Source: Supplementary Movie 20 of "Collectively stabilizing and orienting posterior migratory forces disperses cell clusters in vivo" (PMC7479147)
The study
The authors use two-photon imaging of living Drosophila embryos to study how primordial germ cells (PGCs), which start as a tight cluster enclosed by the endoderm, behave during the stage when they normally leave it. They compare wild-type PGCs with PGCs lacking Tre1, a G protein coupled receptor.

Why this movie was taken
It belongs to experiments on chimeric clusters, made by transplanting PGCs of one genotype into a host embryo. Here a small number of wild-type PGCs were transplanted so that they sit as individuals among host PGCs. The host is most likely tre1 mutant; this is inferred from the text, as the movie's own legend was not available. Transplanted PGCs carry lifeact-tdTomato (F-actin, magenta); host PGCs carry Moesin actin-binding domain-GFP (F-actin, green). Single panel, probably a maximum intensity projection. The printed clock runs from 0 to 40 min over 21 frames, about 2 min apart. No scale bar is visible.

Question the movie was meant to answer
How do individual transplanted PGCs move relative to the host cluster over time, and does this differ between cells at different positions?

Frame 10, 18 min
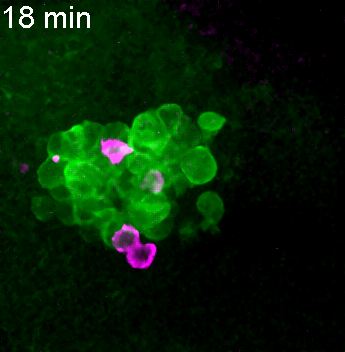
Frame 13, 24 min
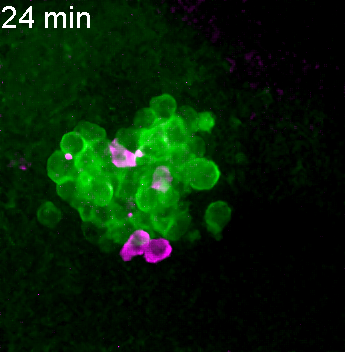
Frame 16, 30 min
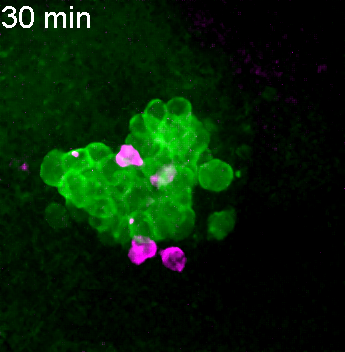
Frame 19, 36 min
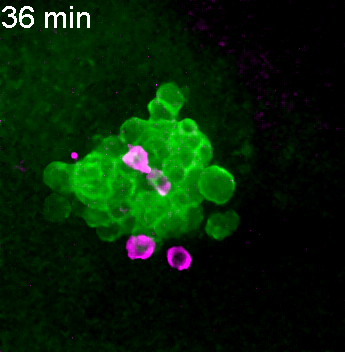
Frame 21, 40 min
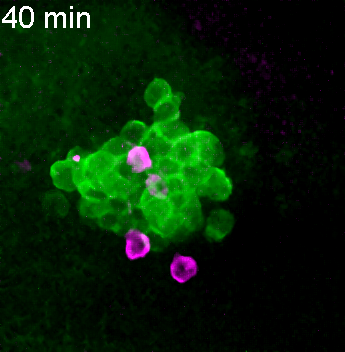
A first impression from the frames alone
The two edge donors polarise away from each other just before their shared contact breaks. Seen: at 24-28 min the second donor holds a lifeact-rich lobe on the side away from its partner, while the outer donor lies against its opposite flank and builds lifeact-rich bulges on its own far side. By 30 min this contact has parted, while the second donor still overlaps the hosts. Inference: two motile cells with opposed fronts may pull symmetrically on one contact and break it, while a contact with a poorly polarised host, which shuffles along instead of resisting, persists. The partner may then be an aid to detachment rather than only an obstacle. Contact repulsion between the donors is an alternative. One pair gives only one event.

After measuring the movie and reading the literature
Two germ cells meet, touch, then part
In one recorded pair, two normal fly germ cells at the edge of a mutant cluster meet, touch for about 16 minutes and part; the outer cell covers most of the distance, and the claimed actin-rich fronts pointing apart were not found.

This is one pair, one parting. Force, myosin and 3D contact could not be tested, and contact lifetime against polarity angle was not measured, so no cause of the break is shown.

Two wild-type germ cells at the edge of a tre1 mutant cluster come together, touch and part. In projection they touch in 9 of 9 frames from 12 to 28 min, with a gap by 30 min. The outer donor starts 26 px from the second, so this contact is newly formed, not left over from the original cluster. In 3 of 3 frames at 24-28 min the second donor has a lobe on the side away from its partner; it is gone at 30 min.

The actin description fails. The lobe is dimmer than the rest of that cell's rim in 3 of 3 frames, and the outer donor is brighter on its partner-facing side in 5 of 6 frames from 24 to 34 min; only 24 min agrees with the reader. The paper says bright F-actin marks the rear of these cells. In this cell that rule held in only 13 of 20 steps, which is near chance, so I borrow it and have not shown it.

Symmetric pulling is not visible but not excluded. The outer cell moves away in 3 of 3 steps up to the break (16 px in total), while the second moves toward it in 2 of 3 (7 px net). Against this reading, in the step in which the gap opens the second cell recedes more than the outer one relative to the hosts (3.7 against 2.3 px, at whole-pixel accuracy), and both recede afterwards.

Other movies do not repeat the pattern: 0 of 5. In Movie 21 one pair parts twice without opposed lobes, then stays in contact for 20 min, and an isolated donor makes a similar lobe. Yet before those two partings the bright side faced the partner in only 2 of 4 cases, and one Movie 9 pair does diverge with a bright rear or tail at the junction.

The larger idea is the authors' own: 'symmetric tugging' by coordinated outward migration, drawn as a rope pulled at both ends, called helpful but not strictly necessary, with pulling not directly measured. Figure 7a shows this pair and scores only the outer cell as detached; its slices show the two at partly different depths, abutting at 26 min.

Verdict: a real but single encounter, misdescribed as opposed actin-rich fronts. What is left is a contact-by-contact question needing many pairs in 3D.

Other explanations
1. Opposed pulling by both cells breaks the contact (first reader), about 15%.
- For: lobe and outer bump point apart; the second cell recedes host-relative in the break step and both recede after 30 min; one WT pair in Movie 9 diverges; the paper favours symmetric tugging.
- Against: second cell moves towards its partner in 2 of 3 steps; lobe dimmer than rim in 3 of 3 frames; outer cell's partner side brighter in 5 of 6 frames. Force not measurable here.

2. Contact repulsion, about 10%.
- For: approach, about 16 min of contact, parting.
- Against: in Movie 21 the one parted pair followed rejoins and stays in contact for its last 20 min; haemocyte CIL needs colliding lamellae, while fly PGCs stay rounded. Not excluded.

3. The lobe is a trailing or host-held part of the second donor while its body is carried along. About 30%; concerns the lobe only and can hold together with the best explanation.
- For: the body moves away from the lobe in 2 of 3 steps.
- Against: no tether to a host is resolved; the cell later moves a little to the lobe's side.

4. Projection artefact, the cells never touch, about 10%.
- For: -10 um slices show them unequally in focus at 12 and 26 min.
- Against: at 26 min they appear abutting in one slice. Membrane contact unproved.

Remaining 10%: other or mixed causes, including tissue motion.

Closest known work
- Nearest: PMC7479147 (source, opened). Same: aligned opposing migration of neighbouring PGCs helps break their contacts; coordination aids detachment. Differs: places force and F-actin at the rear, at the contact, not in actin-rich fronts; does not analyse this pair. Left over as new: only a description of one encounter and an untested contact-by-contact question.
- PMC9473612 (opened by keyword): Drosophila PGCs move as round cells by retrograde cortical flow and rear contractility; weakens reading a lobe as an actin-rich front. It also reports blebbing in 19% of extracted PGCs, so a passing lobe is unremarkable.
- PMC4398973 (opened by keyword): haemocyte contact inhibition; touch, tension build-up, synchronous repulsion, but lamellar and faster.
- PMC7588466, PMC10110502 (abstracts only): zebrafish PGC blebs and protrusions.

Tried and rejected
- Third-cell explanation of the lobe: rejected by area conservation.
- Overlap as the cause of the outer cell's bright inner side: unlikely, since it persists at 30-34 min with a gap and a 5 px exclusion zone.
- Bright side as rear in this cell: 13 of 20 steps, inconclusive; kept only as the paper's finding.
- Global host centroid as drift reference: its mask jumps; replaced by whole-pixel local correlation, which recovered a known shift.
- First segmentation failed at frame 14; frames 13-15 reseeded by hand, so the split line there is approximate.
- Movie 21 top-cell lobe detection mostly missed the visible lobe and the object merges at frames 18-19; its negatives are not used. Movie 21 frame 12 split is wrong.
- Movies 3 and 16 show single separating cells and no outlined donor pair.

